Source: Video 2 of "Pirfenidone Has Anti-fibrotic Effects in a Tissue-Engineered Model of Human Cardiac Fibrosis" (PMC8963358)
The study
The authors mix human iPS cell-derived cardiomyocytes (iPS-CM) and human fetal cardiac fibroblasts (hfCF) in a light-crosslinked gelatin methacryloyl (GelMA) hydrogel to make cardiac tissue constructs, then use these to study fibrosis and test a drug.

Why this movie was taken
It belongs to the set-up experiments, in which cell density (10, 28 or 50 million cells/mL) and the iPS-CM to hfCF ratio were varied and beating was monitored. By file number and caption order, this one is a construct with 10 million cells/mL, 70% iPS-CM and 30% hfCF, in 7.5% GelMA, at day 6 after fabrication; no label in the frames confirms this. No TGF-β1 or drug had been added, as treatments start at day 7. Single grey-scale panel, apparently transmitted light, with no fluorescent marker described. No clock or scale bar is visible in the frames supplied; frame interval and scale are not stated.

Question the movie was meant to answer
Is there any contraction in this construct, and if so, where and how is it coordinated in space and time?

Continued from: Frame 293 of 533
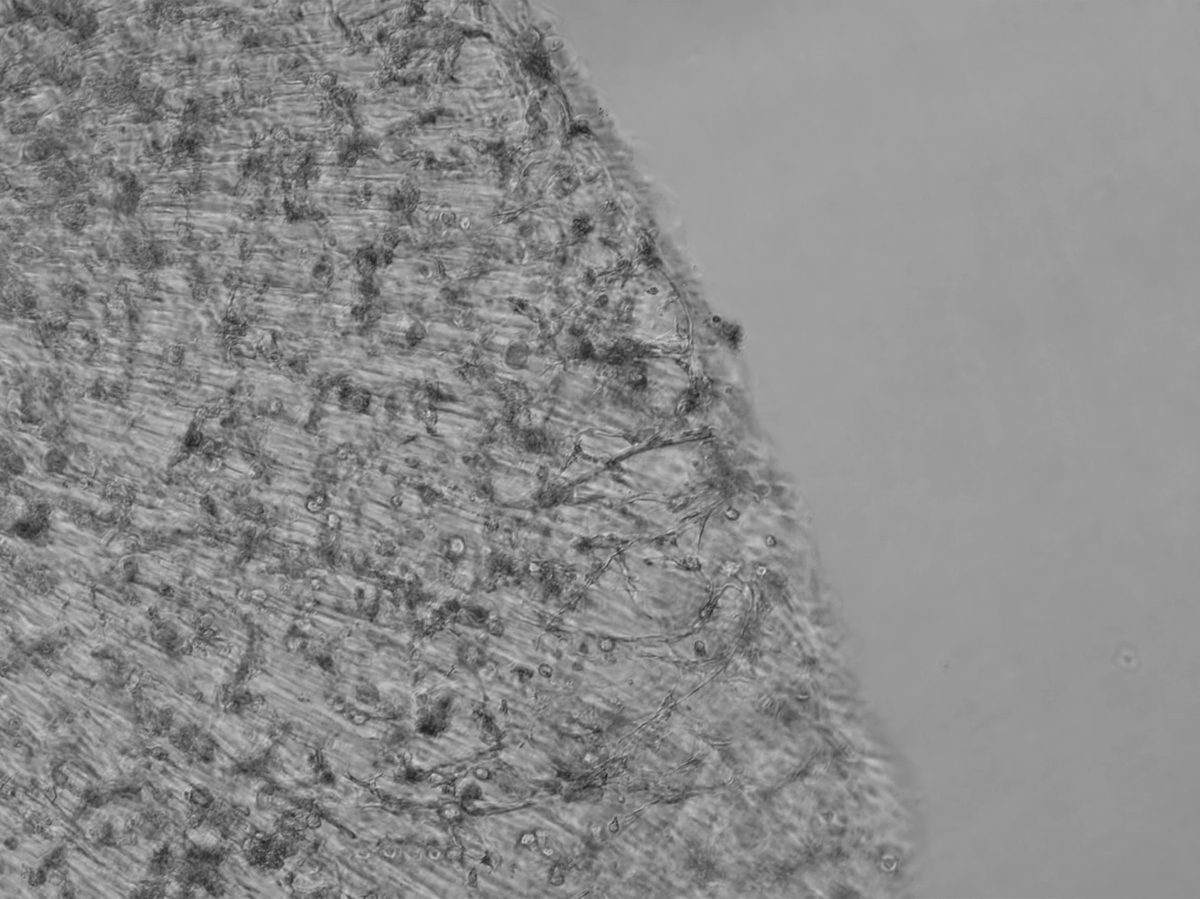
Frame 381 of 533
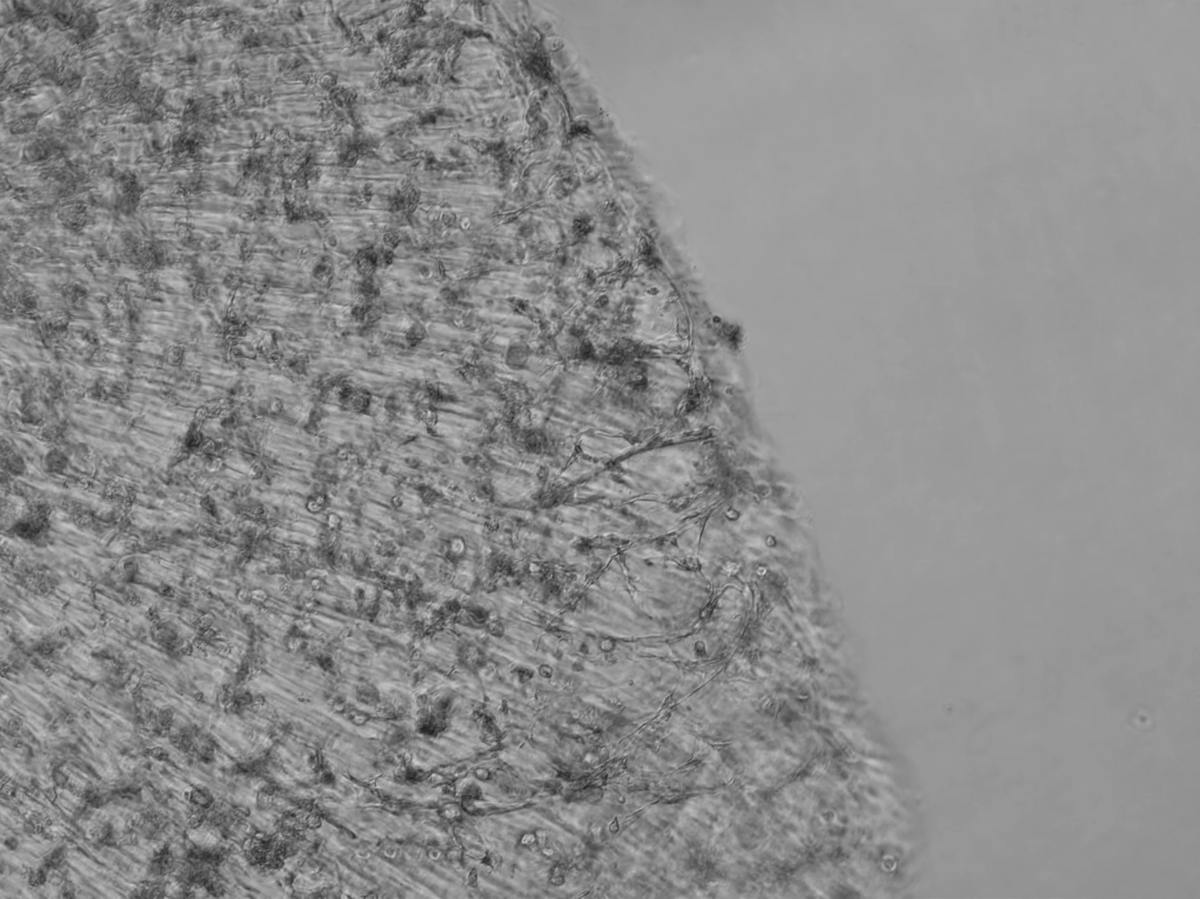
The two deep clusters slide apart again after their coincidence: the slower one, beating near frames 295, 332 and 371, now trails the other, which beats near 321 and 352, by about 5 and then 11 frames. Well-coupled pacemakers would be expected to lock when they come so close in phase; these pass through without visible capture, which is good evidence that excitation does not travel effectively between them. The marginal group keeps its own time, near 295, 325 and 358.

Slow contractors join in, one near the margin from about 316 to 340 and the group below the forked strand from about 340, again with abrupt shortening and gradual relaxation, and two isolated deep groups fire near 323 and 357. No site leads the field and no wave crosses it. Day 6 may be early: iPS-derived cardiomyocytes generally have short, poorly aligned sarcomeres and need time after encapsulation to rebuild contacts, so each cluster can pull on its surroundings without recruiting the next.

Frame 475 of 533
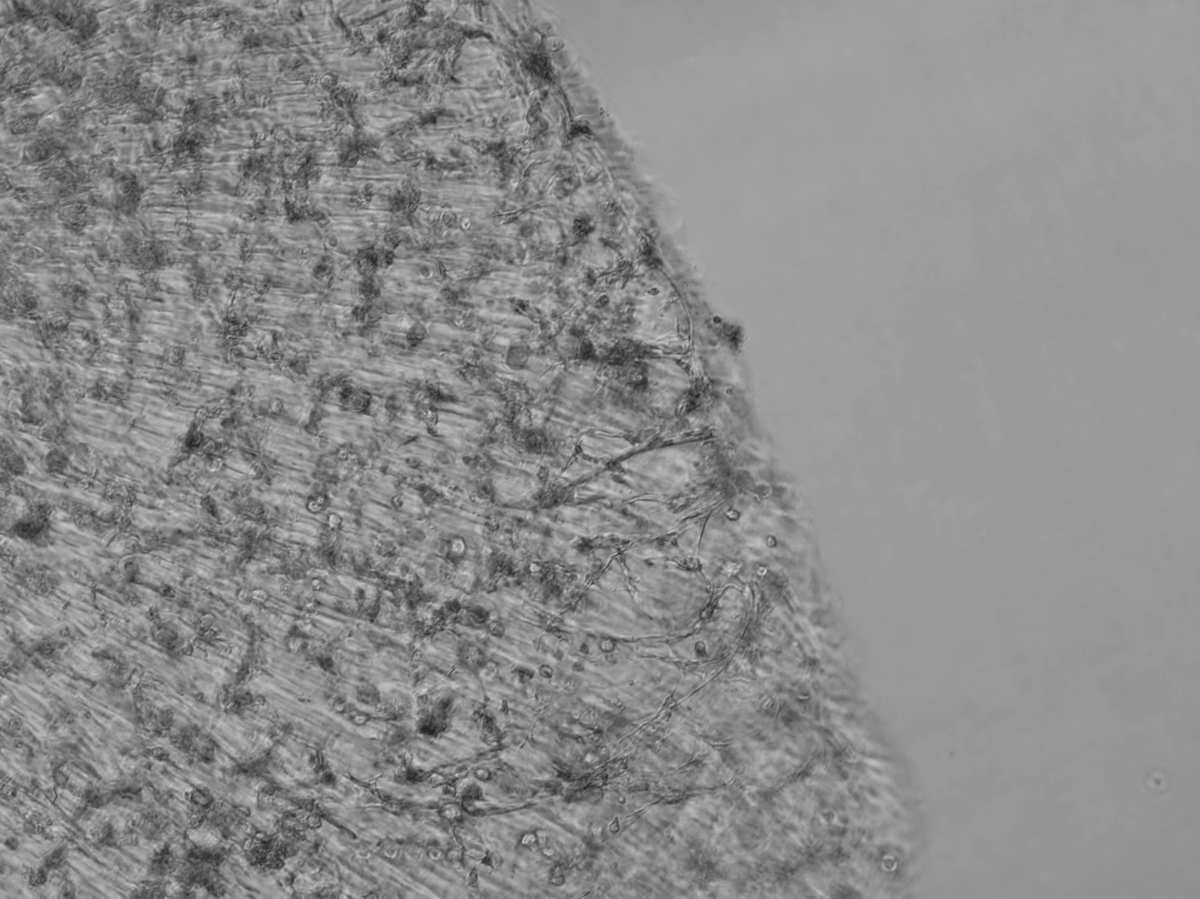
Fast and slow contractors work side by side. The marginal process is pulled inward near frames 388, 421 and 451, the first deep cluster beats near 384, 416 and 447, and the slower deep cluster near 408 and 444, each twitch lasting about 8 to 10 frames. By contrast, a marginal cluster next to the beating process gathers up and darkens at about 404 and stays so until roughly 465, through two twitches of its neighbour, and another group on the margin holds from about 433 to 478. Adjacent cells with such different timing probably do not share an effective electrical connection.

The long contractions are harder to explain. Immature calcium handling, a prolonged action potential or cooling on the stage could each slow relaxation, although cooling alone should slow all the groups. Crosslinked gel grips each cell on all sides, so even strong tension yields little shortening, and many deep sites move by less than a pixel. No coordinated, tissue-scale beat appears.

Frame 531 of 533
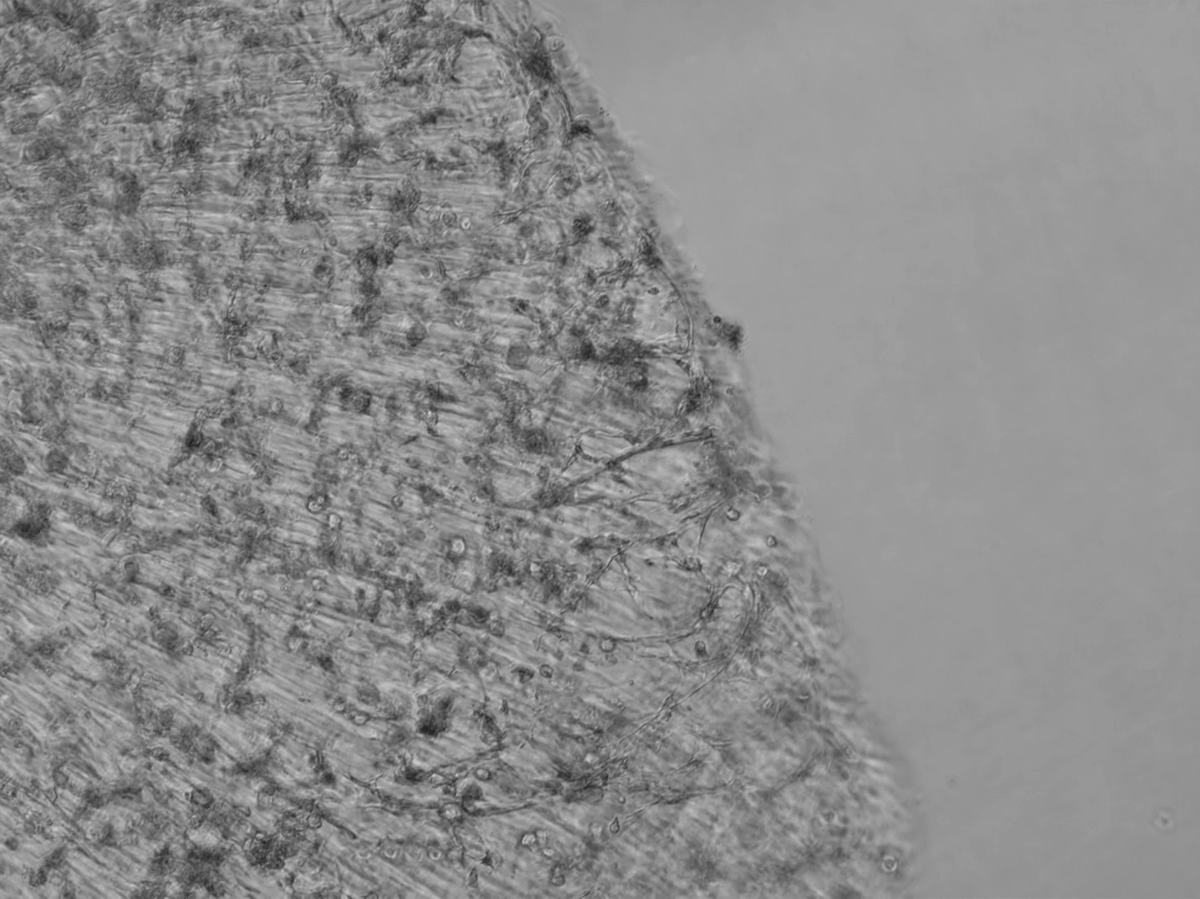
The construct ends the movie still beating in pieces. The marginal group twitches near frames 486 and 522, the first deep cluster near 475 and 509, and the slower deep cluster near 482 and 522. The marginal and first deep groups started together at the beginning, but the marginal one now trails by 10 to 13 frames, so even rhythms this similar are not locked. One slow group near the margin contracts again near 498 and another farther in near 511.

For this field, then, cardiomyocytes contract at many sites but not together, with no common origin and no spread across the tissue. Sparse coupling is the likeliest reason. Cooling outside the incubator could lower the rates, since iPS-derived cardiomyocytes beat at about 0.5 Hz at 24 °C and 1.3 Hz at 36 °C [PMC10098744], but it would not by itself explain why groups differ. Calcium imaging under pacing at 37 °C would show whether one stimulus can capture them all, and denser constructs would test whether closer contacts restore shared beating.

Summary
In this engineered heart tissue, cardiomyocytes and fibroblasts in GelMA can contract as one only if excitation and force pass between cells. Here they contract in about twenty small, separate places, spread from the margin to deep in the gel, while most cells between them stay still. The most visible group pulls a thin process beside a dense marginal cluster inward by about three pixels, 17 times, every 32 frames on average (29 to 37). A deep cluster and a partner site near it beat together, also 17 times, every 31 frames; another deep cluster beats 15 times, every 36. Other groups contract rarely, every 100 frames or more, with abrupt onset and relaxation over 20 to 60 frames. One deep group beats only rarely until about frame 205, then roughly every 40 frames. No net compaction appears. A brief blur around frames 14 to 30 affects all cells and is not contraction.

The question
There is contraction, local and unsynchronised. The marginal and first deep groups begin in step at frame 6 and are 10 to 13 frames apart by the end. Two deep clusters drift into coincidence near frame 257 and out again without locking. Coordination is confined to small groups, such as the paired deep sites, which always start within about two frames of each other, less than the roughly 3.4 frames between new images. No common origin or wave appears. In the paper's constructs at 28 and 50 million cells/mL, the same measurement finds one period across almost the whole field, so asynchrony here is not a limit of the method. The frame interval is unknown; at 30 frames per second the regular groups would beat about 50 to 57 times per minute.

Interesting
1. The groups keep different intervals and pass through each other's phase. Each probably has its own pacemaker cells and too few gap junctions to its neighbours. I am confident of the independence, less of the cause. Isolated human stem cell-derived cardiomyocytes also differ widely, with intervals of 0.44 to 7.2 s [PMC8178324]. Calcium imaging with point pacing and connexin 43 staining would test coupling.

2. Brief twitches (8 to 10 frames) coexist with contractions lasting several times longer, even between neighbours. Differing maturity, action potential length or calcium removal could explain this; fibroblast traction seems too slow. The contrast is clear, the cause a guess. Voltage and calcium imaging with troponin T and vimentin staining would separate these.

3. The largest movements, about two to three pixels, are mostly near the margin; most deep sites move by less than one. Freer deformation at the edge, better oxygen supply or sharper focus could each favour this. Beating itself is not restricted to the margin, so depth does not abolish it. Traction mapping, with viability and hypoxia probes from margin to core, would test it. The forked strand stays nearly still beside the strongest beat, so force fades within a short distance of gel.

